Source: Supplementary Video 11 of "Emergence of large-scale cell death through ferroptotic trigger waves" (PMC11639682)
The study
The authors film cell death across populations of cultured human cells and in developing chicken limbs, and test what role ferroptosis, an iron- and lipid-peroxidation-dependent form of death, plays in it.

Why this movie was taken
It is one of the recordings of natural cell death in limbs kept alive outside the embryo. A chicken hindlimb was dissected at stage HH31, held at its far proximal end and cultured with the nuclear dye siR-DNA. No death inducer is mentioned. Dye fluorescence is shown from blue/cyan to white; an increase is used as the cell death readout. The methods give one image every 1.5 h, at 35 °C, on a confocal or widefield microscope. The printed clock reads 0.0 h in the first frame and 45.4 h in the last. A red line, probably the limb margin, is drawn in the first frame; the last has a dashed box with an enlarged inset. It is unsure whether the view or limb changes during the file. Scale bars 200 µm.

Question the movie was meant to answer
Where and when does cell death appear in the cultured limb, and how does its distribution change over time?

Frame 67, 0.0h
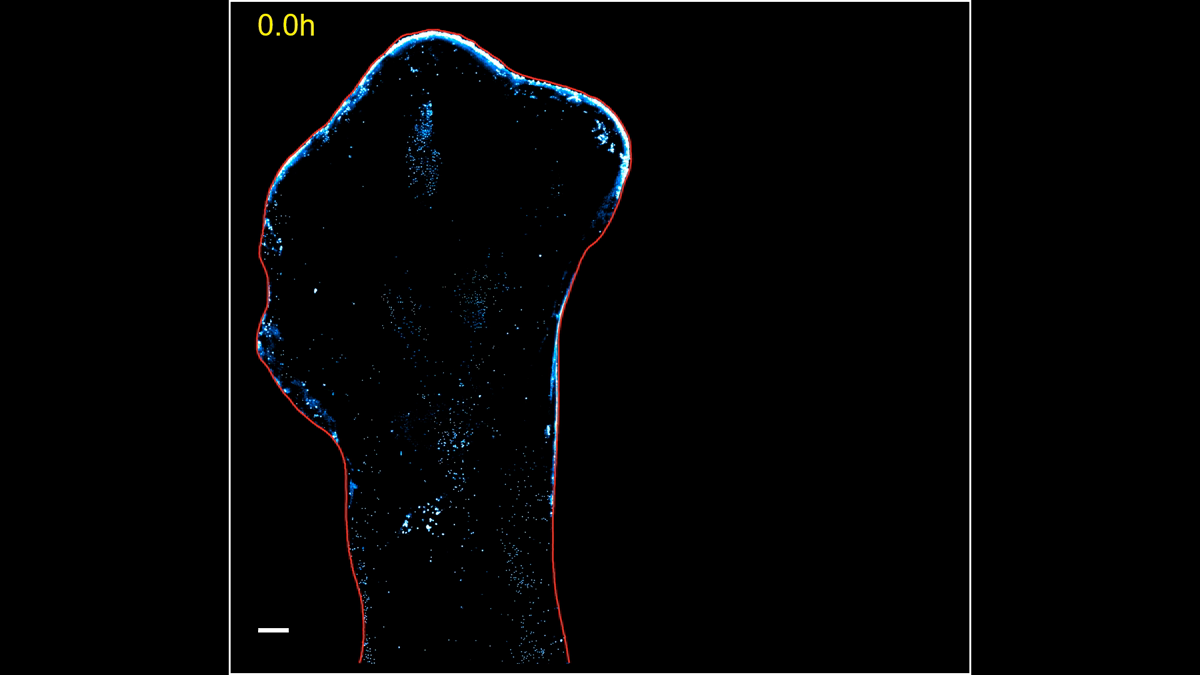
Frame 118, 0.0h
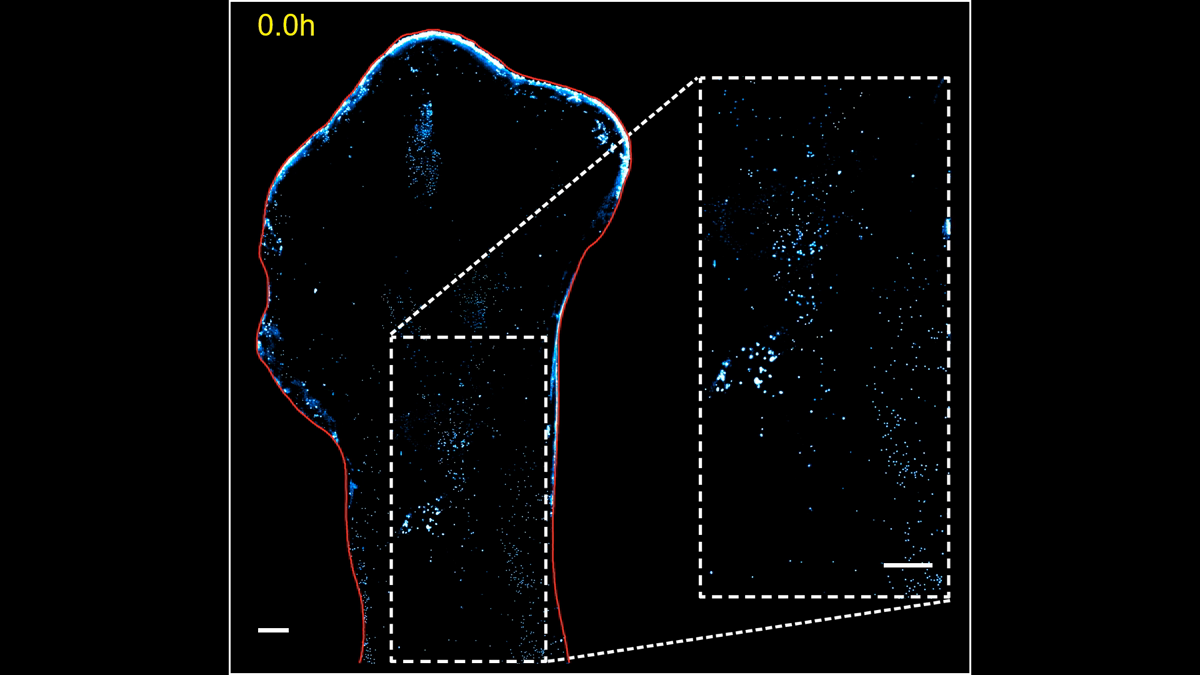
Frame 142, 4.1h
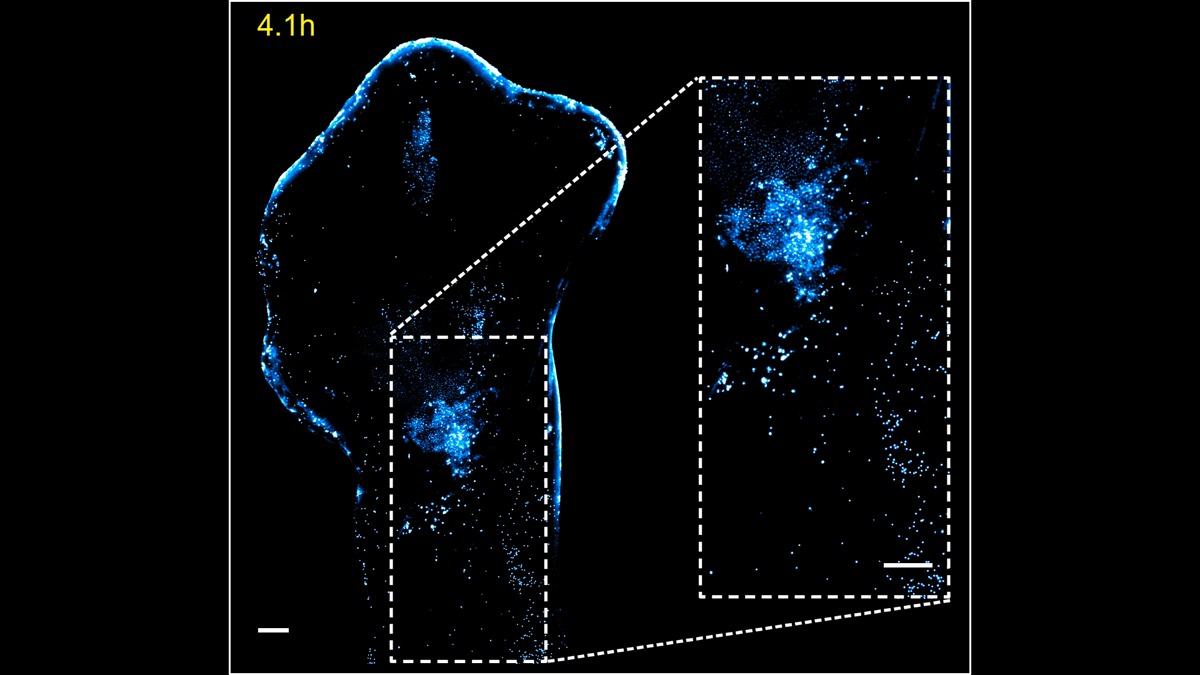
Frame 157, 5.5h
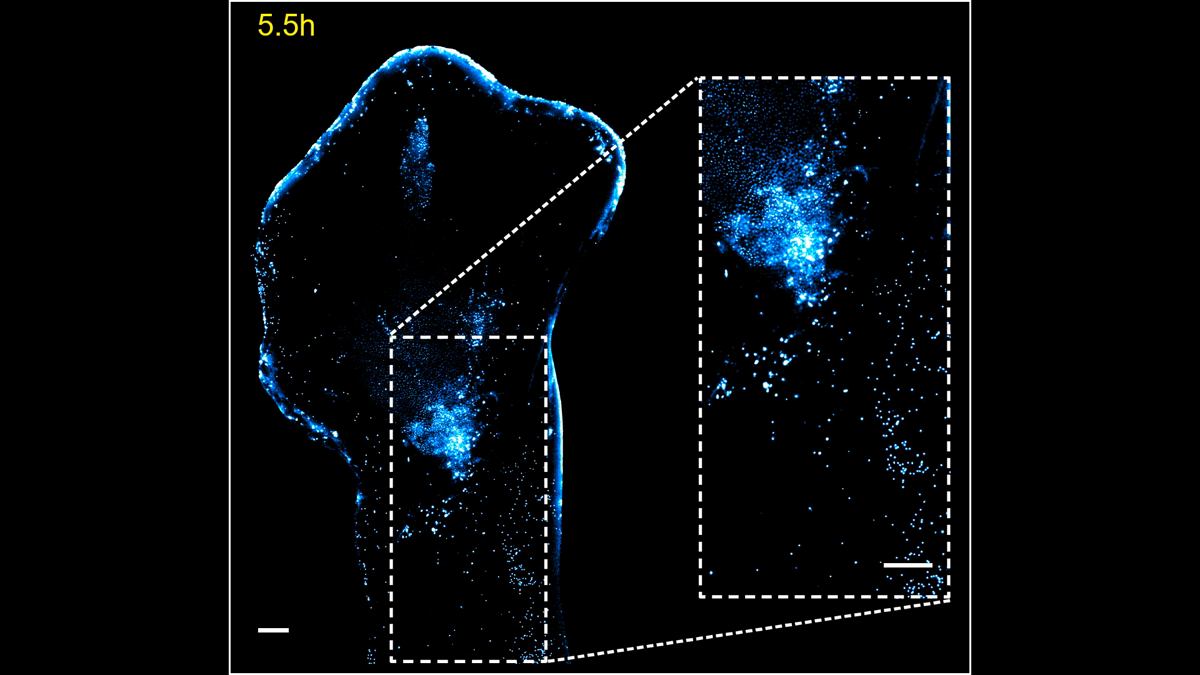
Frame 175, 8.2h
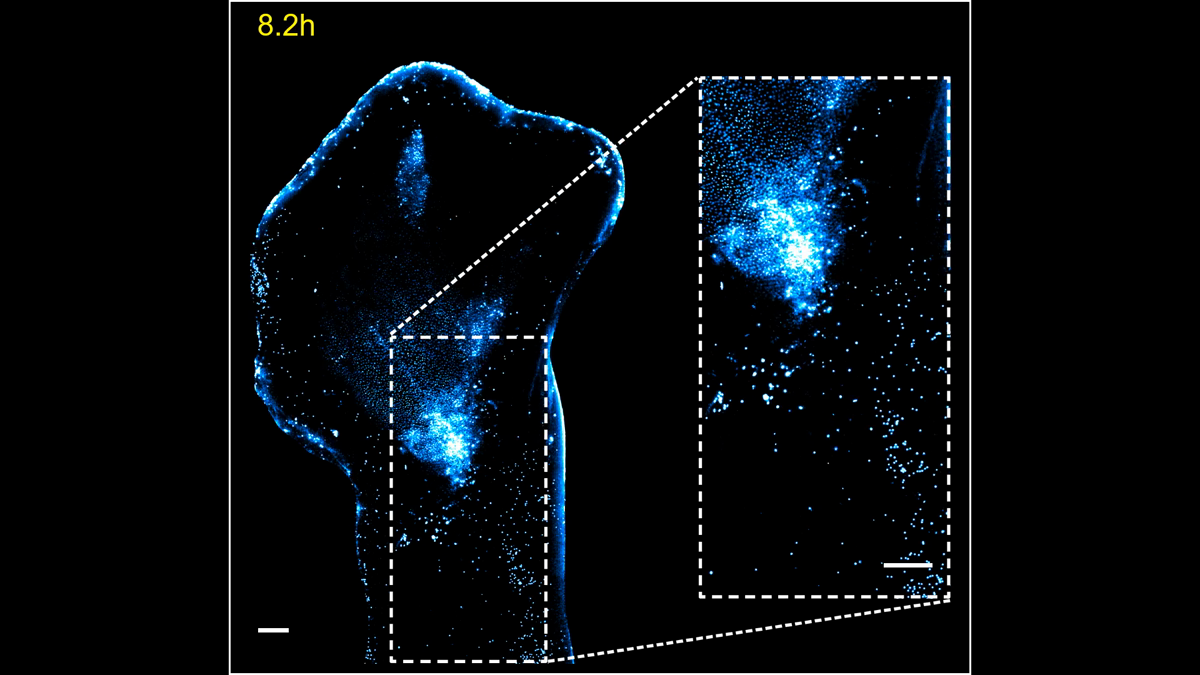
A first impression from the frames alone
Faint loose groups of nuclei at 0 h prefigure the later death zones, while the brightest early debris does not. Seen: at 0 h the distal shank holds a loose patch with a fainter group to one side, and both become lobes of the patch that fills by 1.4-2.7 h. A faint group beside the ankle becomes the ankle patch. A second very faint group across the central foot lies near the site that turns intense at 13.7-16.4 h. The much brighter shank clumps, the branched clumps inside the digit tip and the digit streak never seed a spreading zone. Inference: the limb may already hold a map of primed cells before coherent death, with bright debris marking completed, non-spreading apoptosis. The earlier notes treated these sites one at a time and did not describe a general prepattern. Match between the faint foot group and the later arc is only approximate because the foot shifts and tilts.

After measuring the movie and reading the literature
Early scattered nuclei only loosely mark later death
In one cultured chick leg the tissue that dies in the first hours mostly lies close to scattered dye-bright nuclei already present at the start, but only about half of such groups go on to fill with dying cells, and their faintness is not a reliable sign because a second leg shows the opposite brightness pattern.

The tests that would show a primed prepattern cannot be run: there is one dye channel, no image before 0 h and only two limb films. Of the tests that can be run, several went against the finding.

At 0 h this limb has loose groups of labelled nuclei in the distal shank, at its side, by the ankle and in the central foot. All 4 groups named by the reader fill later. But counted without choosing, only 8 of 15 groups fill by 9.6 h, and 4 of 7 in the second limb, Video 10. Matched areas elsewhere often fill too; with looser linkage only 1 of 7 and 1 of 8 groups beat them both early and late. A group is therefore a weak forecast.

At the tissue level the association in this limb is stronger. After registration and masking the drawn box and the original puncta, density of all puncta predicts newly lit tissue with AUC 0.93-0.95 up to 4.1 h, falling to 0.75 at 16.4 h, where it is not significant; midline position alone gives 0.65-0.75. Of tissue filled by 6.9 h, 92-98% lies near a grouped nucleus, against 45% of all tissue. The association survives control for distance from the first patch. One merged central group carries much of this. In Video 10 it appears at 3 of 6 steps and not at the first.

Brightness does not separate spreading from inert sites in general. Here, 6 of 8 faint but 2 of 7 bright groups fill, as the reader saw; in Video 10 it is 1 of 3 against 3 of 4, and death broadens from a bright midline streak. Even here the shank-core nuclei match the digit streak in brightness (116 and 118), the bright half predicts better up to 4.1 h, and the streak fills from 3.9 to 30. The brightest shank clump does stay inert to 16.4 h. The right-shank scatter, as dense as the foot group, reaches only 12.4.

I think these are mostly early deaths in central tissue already being remodelled, some acting as initiation sites. Shared anatomy without seeding is a serious rival. The paper already says this limb starts dying at several sites, shows greater induced lipid peroxidation centrally, and defines culture initiation sites as small dead groups that grow; death at the foot-shank boundary at HH31 is known. What is left as new is a measured, imperfect overlap in one limb. The death mode, priming and causality are untested.

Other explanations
1. Shared anatomy: central muscle/tendon or in-focus tissue has both early dead nuclei and later death, with no seeding. About 33%. For: matched areas fill often, midline position alone gives AUC 0.65-0.75, known HH31 death zone here. Against: density outperforms midline position and survives control for distance.

2. A map of primed living cells, with bright nuclei as completed non-spreading apoptosis (the reader's reading). About 7%. For: 6 of 8 faint but 2 of 7 bright groups fill in this limb; bright half loses significance from 6.9 h. Against: bright half is better to 4.1 h, shank core as bright as streak, streak fills, brightness reversed in Video 10. No peroxidation, caspase or iron channel.

3. Display, dye loading, depth or drift artefact for the whole association: about 5%. The overlay corrupted the first map, but the association persisted after masking. Faint/bright labels could still reflect depth.

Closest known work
PMC11639682 (opened, source, nearest): same movie; multiple initiation sites and greater central than lateral peroxidation. In culture it defines an initiation site as >5 dead cells within 40 um followed by growth. New here: only the measured, imperfect overlap between 0 h nuclei and later filling.
PMC8451844 (opened, passages): massive TUNEL death separating foot flexors from zeugopod at HH31 and joint death at stage 30; same region and stage, fixed tissue, no forecast.
PMC5067507 (opened, passages): DNA damage precedes caspase activation in interdigits; a pre-death mark, different tissue and marker.
PMC8007748 (opened, passages): ferroptotic cells pass death to neighbours in culture; no limb.
PMC11445842 (abstract only): macrophages in interdigits before death.

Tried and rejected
First label-time map counted the dashed box as signal; redone masked. First Video 10 run failed on a frame without the outline; redone, translation-only, NCC 0.70 falling to 0.30. Shift-null p-values use overlapping shifts and are indicative only. Faint-versus-bright as a general rule rejected. Object-level count weakened the earlier pixel-level claim, because one merged central group of 299 puncta carries much of it; region boxes were placed by eye. Tests needed but impossible here: imaging before 0 h, a lipid-peroxidation/caspase/iron channel, inhibitor-treated limbs on film, more limbs.

